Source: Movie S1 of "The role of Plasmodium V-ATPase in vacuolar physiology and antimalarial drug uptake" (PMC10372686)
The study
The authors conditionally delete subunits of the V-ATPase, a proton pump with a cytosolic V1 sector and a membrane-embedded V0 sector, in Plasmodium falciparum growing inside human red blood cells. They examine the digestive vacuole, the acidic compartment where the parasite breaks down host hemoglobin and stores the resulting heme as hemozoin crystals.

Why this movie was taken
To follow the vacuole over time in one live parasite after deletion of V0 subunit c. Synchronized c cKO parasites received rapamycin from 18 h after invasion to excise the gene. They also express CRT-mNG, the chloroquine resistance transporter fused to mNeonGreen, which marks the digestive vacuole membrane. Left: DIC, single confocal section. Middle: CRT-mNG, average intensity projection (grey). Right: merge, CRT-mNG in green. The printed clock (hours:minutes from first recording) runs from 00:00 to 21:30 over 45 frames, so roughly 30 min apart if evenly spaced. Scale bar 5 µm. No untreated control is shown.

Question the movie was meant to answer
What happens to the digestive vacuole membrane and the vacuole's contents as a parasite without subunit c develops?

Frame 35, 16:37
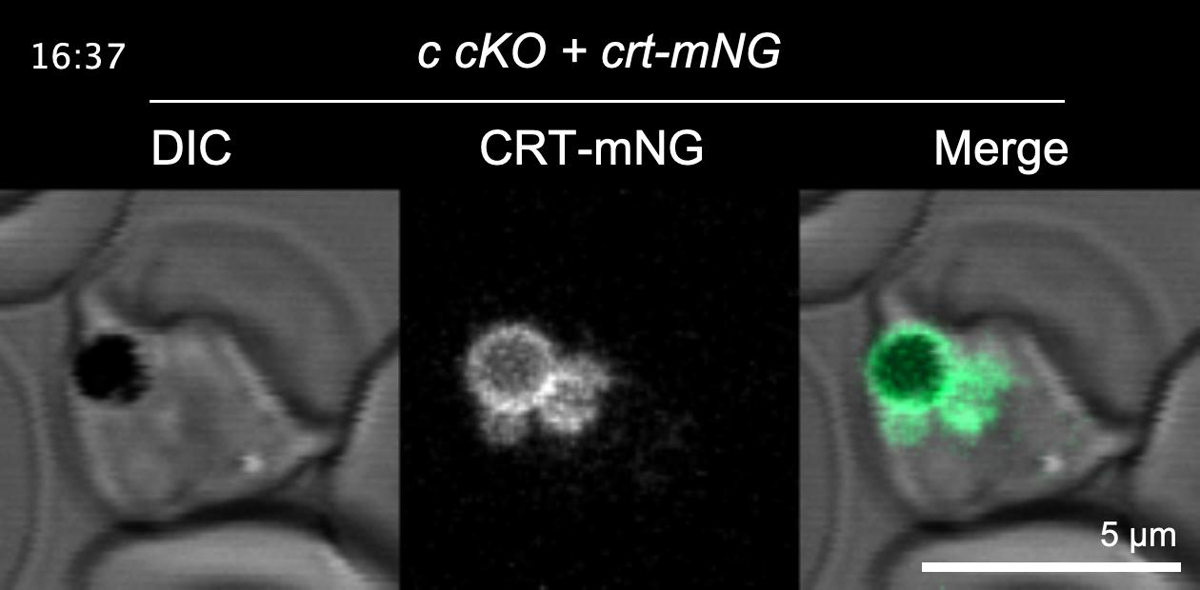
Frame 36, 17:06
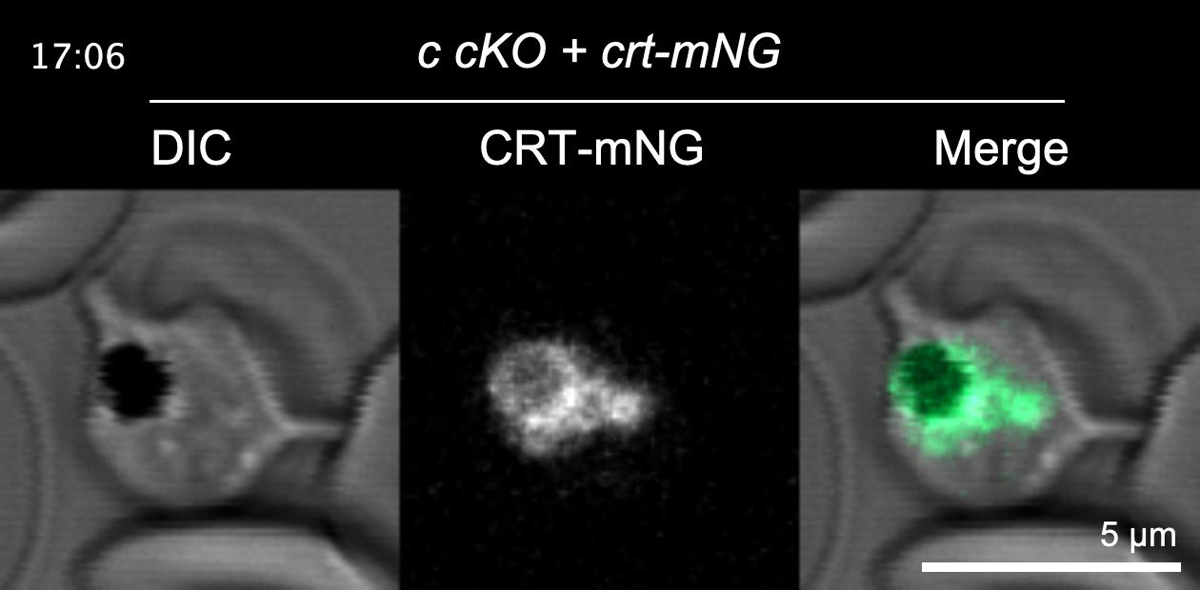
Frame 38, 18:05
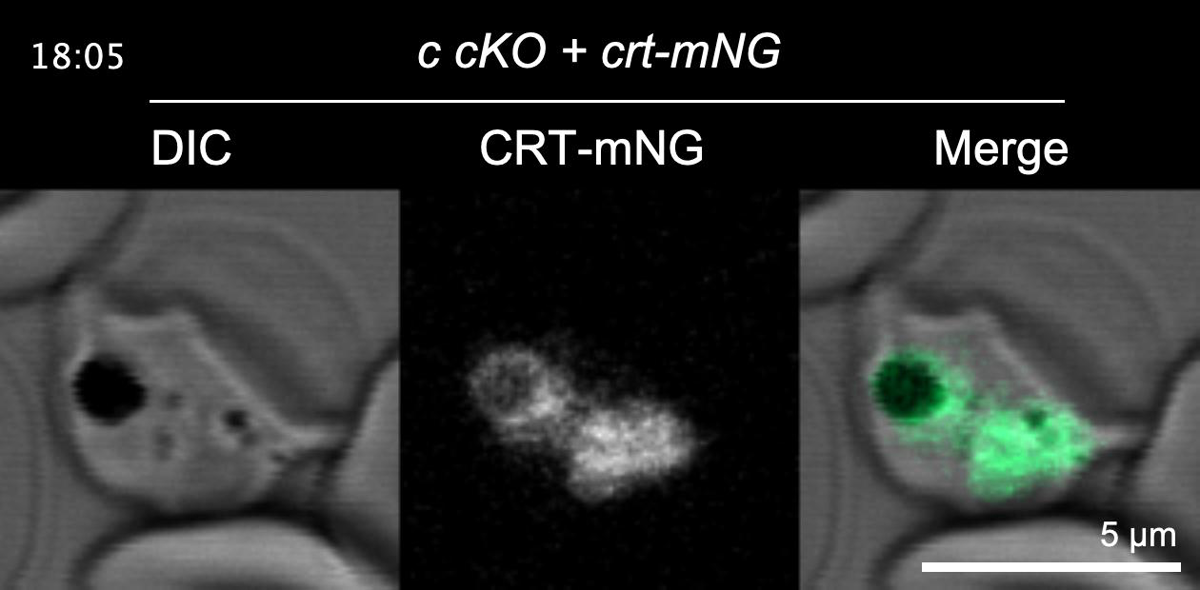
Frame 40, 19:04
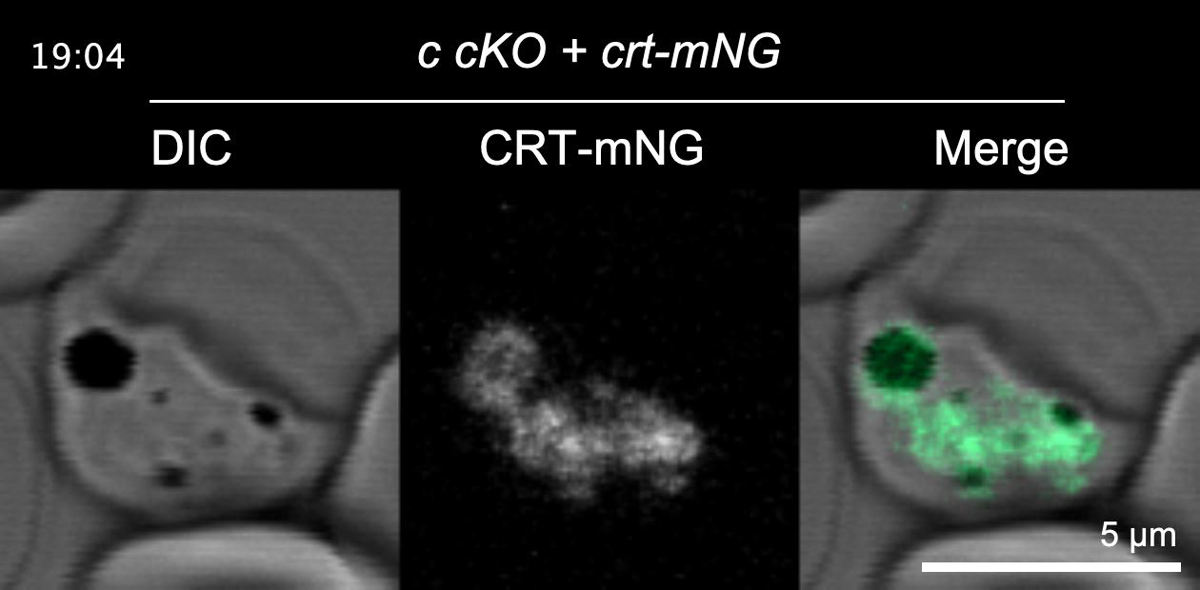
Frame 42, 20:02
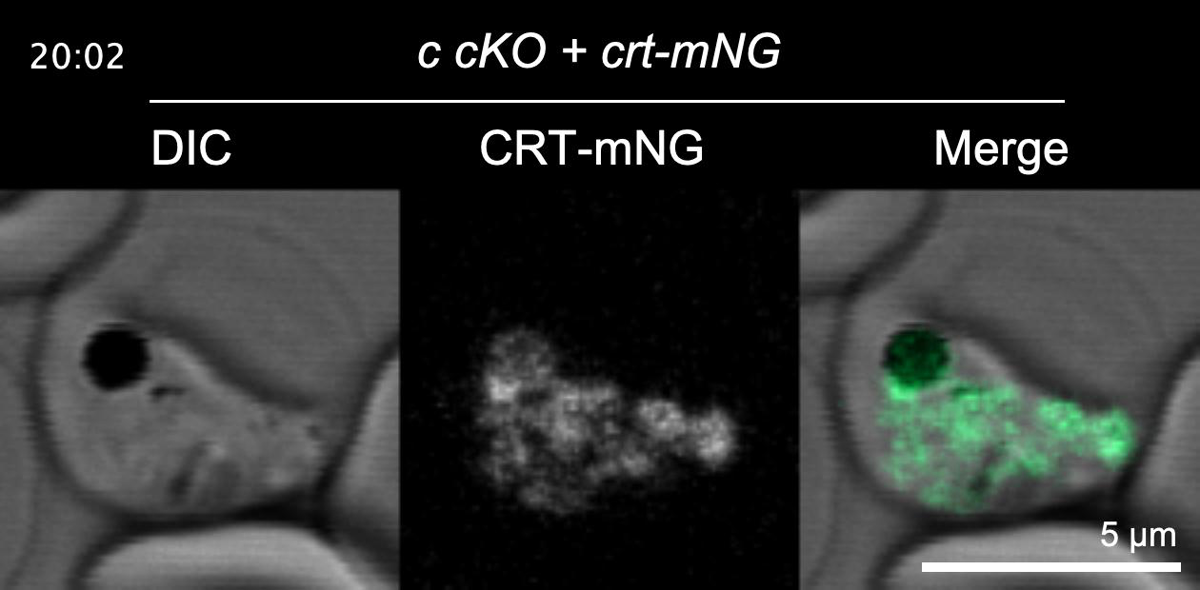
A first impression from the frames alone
CRT and crystals part company: the remnant keeps most hemozoin but a dim CRT rim. Seen: at 16:37 the sphere's rim is about as bright as the larger lobe. From 18:05 on the rim is clearly dimmer than the fragments, while hemozoin stays mostly with the sphere. The notes measured nearly constant total CRT-mNG, so bleaching explains little. Inference: CRT may be sorted out of the crystal-bearing membrane, or the fragments only look brighter because many membranes overlap in the projection. If sorted, fission would yield chemically different daughters: a crystal store poor in transporter and transporter-rich vesicles.

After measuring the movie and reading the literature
Crystal-holding vacuole piece dims as vacuole splits
In the one filmed malaria parasite (1 of 1), and by eye in one still of the same mutant, the vacuole piece wrapped round the main crystal ball has a dim transporter rim after the vacuole breaks up, but whether the transporter was sorted out is untested.

The tests that would prove sorting could not be run: there is no second membrane marker, no lipid dye, no single fluorescence section and no other movie. What follows concerns one filmed cell (1 of 1).

The malaria parasite stores heme crystals in a digestive vacuole whose membrane carries the transporter CRT. In this parasite, lacking V-ATPase subunit c, the vacuole rounds up, buds and fragments. The piece holding most of the crystals ends with a dim rim. That is seen: the fragment-free side of the rim falls from 157 to 72 while total CRT signal stays level at 180 to 181. Bleaching is therefore unlikely. Size alone predicts a 16% loss, and a similar-sized vacuole early in the movie had a rim of 147. The centre fell too, to 0.63 of its earlier value.

How large the loss per membrane area is depends on a radius that is hard to measure. Estimates are 0.45-0.73 of the former density. Using the pigment body as a ruler gives 0.52-0.68, and 0.73-0.94 if optical blur enlarges it by 0.1 um.

Two measurements count against a simple sorting story. First, the pigment fills more of the sphere just as the rim dims, so shading by packed crystals is confounded with fission. In the intact vacuole pigment dimmed the interior by 11% and the rim not at all, and at frames 31-35 the sphere was already 82% filled with a rim of 130, so shading seems incomplete but is not excluded. Second, fragments are not steadily brighter: their mean relative to the rim is about 1.4 at frames 37-39, 1.05 at 40-41, up to 1.48 at 42-43 and 0.93 at 45. Overlapping membranes in the projection explain much of that contrast.

Stills in the source figure are divided. The one fragmented c-null CRT cell in Fig. 4G has a faint ring round its pigment ball, but its bright CRT areas also hold much pigment. Among three a-null cells in Fig. 4B, one has a bright ring near its main pigment and two are mixed. Fig. 4D shows pigment scattered to varying degrees. Crystals and CRT therefore do not always part company.

The paper describes collapse, fission and mislocalized crystals, and prints this cell in Fig. 4K without remarking on the rim. Supplement Figs. S7 and S8 show no CRT. The PfATG18 paper, the nearest other one opened, reports fission into CRT-marked fragments but not this partition in the passages read. What is left as new is a measured dimming in one cell; its cause is open.

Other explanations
1. Overlap of fragment membranes in the projection. For: average projections; fragment/rim ratio falls from 1.45 to 1.05 at 40-41 and 0.93 at 44-45. Against: it is 1.26-1.48 again at 42-43, and overlap cannot dim the remnant's own free rim. As contributor to contrast about 80%; as whole story about 10%.
2. Shading by packed hemozoin. For: filling and dimming rise together in time; interior 0.89x over pigment, p=0.02. Against: no rim effect in intact frames, and the centre fell less than the rim. As main cause about 30%.
3. Radius or geometry error. For: fits range 0.54-0.77 um, and a 0.1 um overestimate of the pigment radius lifts density to 0.73-0.94. Against: still below 1, and centre brightness, which is nearly size-independent, also fell. As main cause about 15%.
4. Bleaching, focus drift or stack clipping. Against: total conserved; pigment edge sharp. Clipping not excluded. About 10%.
5. Loss of membrane proteins in general, or new membrane in the remnant, rather than CRT sorting. Subunit a also shows bright spots away from the vacuole in a c-null still, but without CRT. Within a real deficit, not separable; about 25%.

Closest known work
PMC10372686 (source, opened): same cell, same fission and crystal mislocalization; no CRT per compartment.
PMC13645220 (PfATG18, opened, passages and section 24200 on): nearest other paper. Same: digestive vacuole fission into CRT-marked, hemozoin-containing fragments, linked to V-ATPase disassembly. Differs: its bright/dim classes are HRP2 cargo, its CRT-free vesicles are undelivered hemoglobin compartments, and no CRT-poor crystal remnant appears in the passages read.
PMC3374814 (PfCRT-GFP, opened, passages): secondary CRT-labelled compartments beside the vacuole; no transporter/crystal partition in the passages read.
PMC9108610 and PMC6697732: seen as search results only, general membrane fission and tubulation.
Left as new: only the measured dimming of the crystal-holding piece in one cell.

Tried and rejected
Circle fits locked on neighbouring cells, discarded. Fits in 25, 30 and 33 poor because the vacuole is not round. Hemozoin-anchored profiles failed in 32 and 35 and stopped after 40. A heavy shell fit returned nothing; the lighter one gives fractions above 1, so only its trend (amplitude 42, 23, 15) is noted. Its continued fall from 23 to 15 after frame 41 is unexplained if the remnant has separated; late fits are contaminated by fragments, as are centre values in 42-43. Pigment filling values above 1 show that the fitted CRT radius is often too small in frames 33 and 37-41. Scripts errored in checks. Membrane density in fragments cannot be measured, so transporter-rich vesicles are not shown.

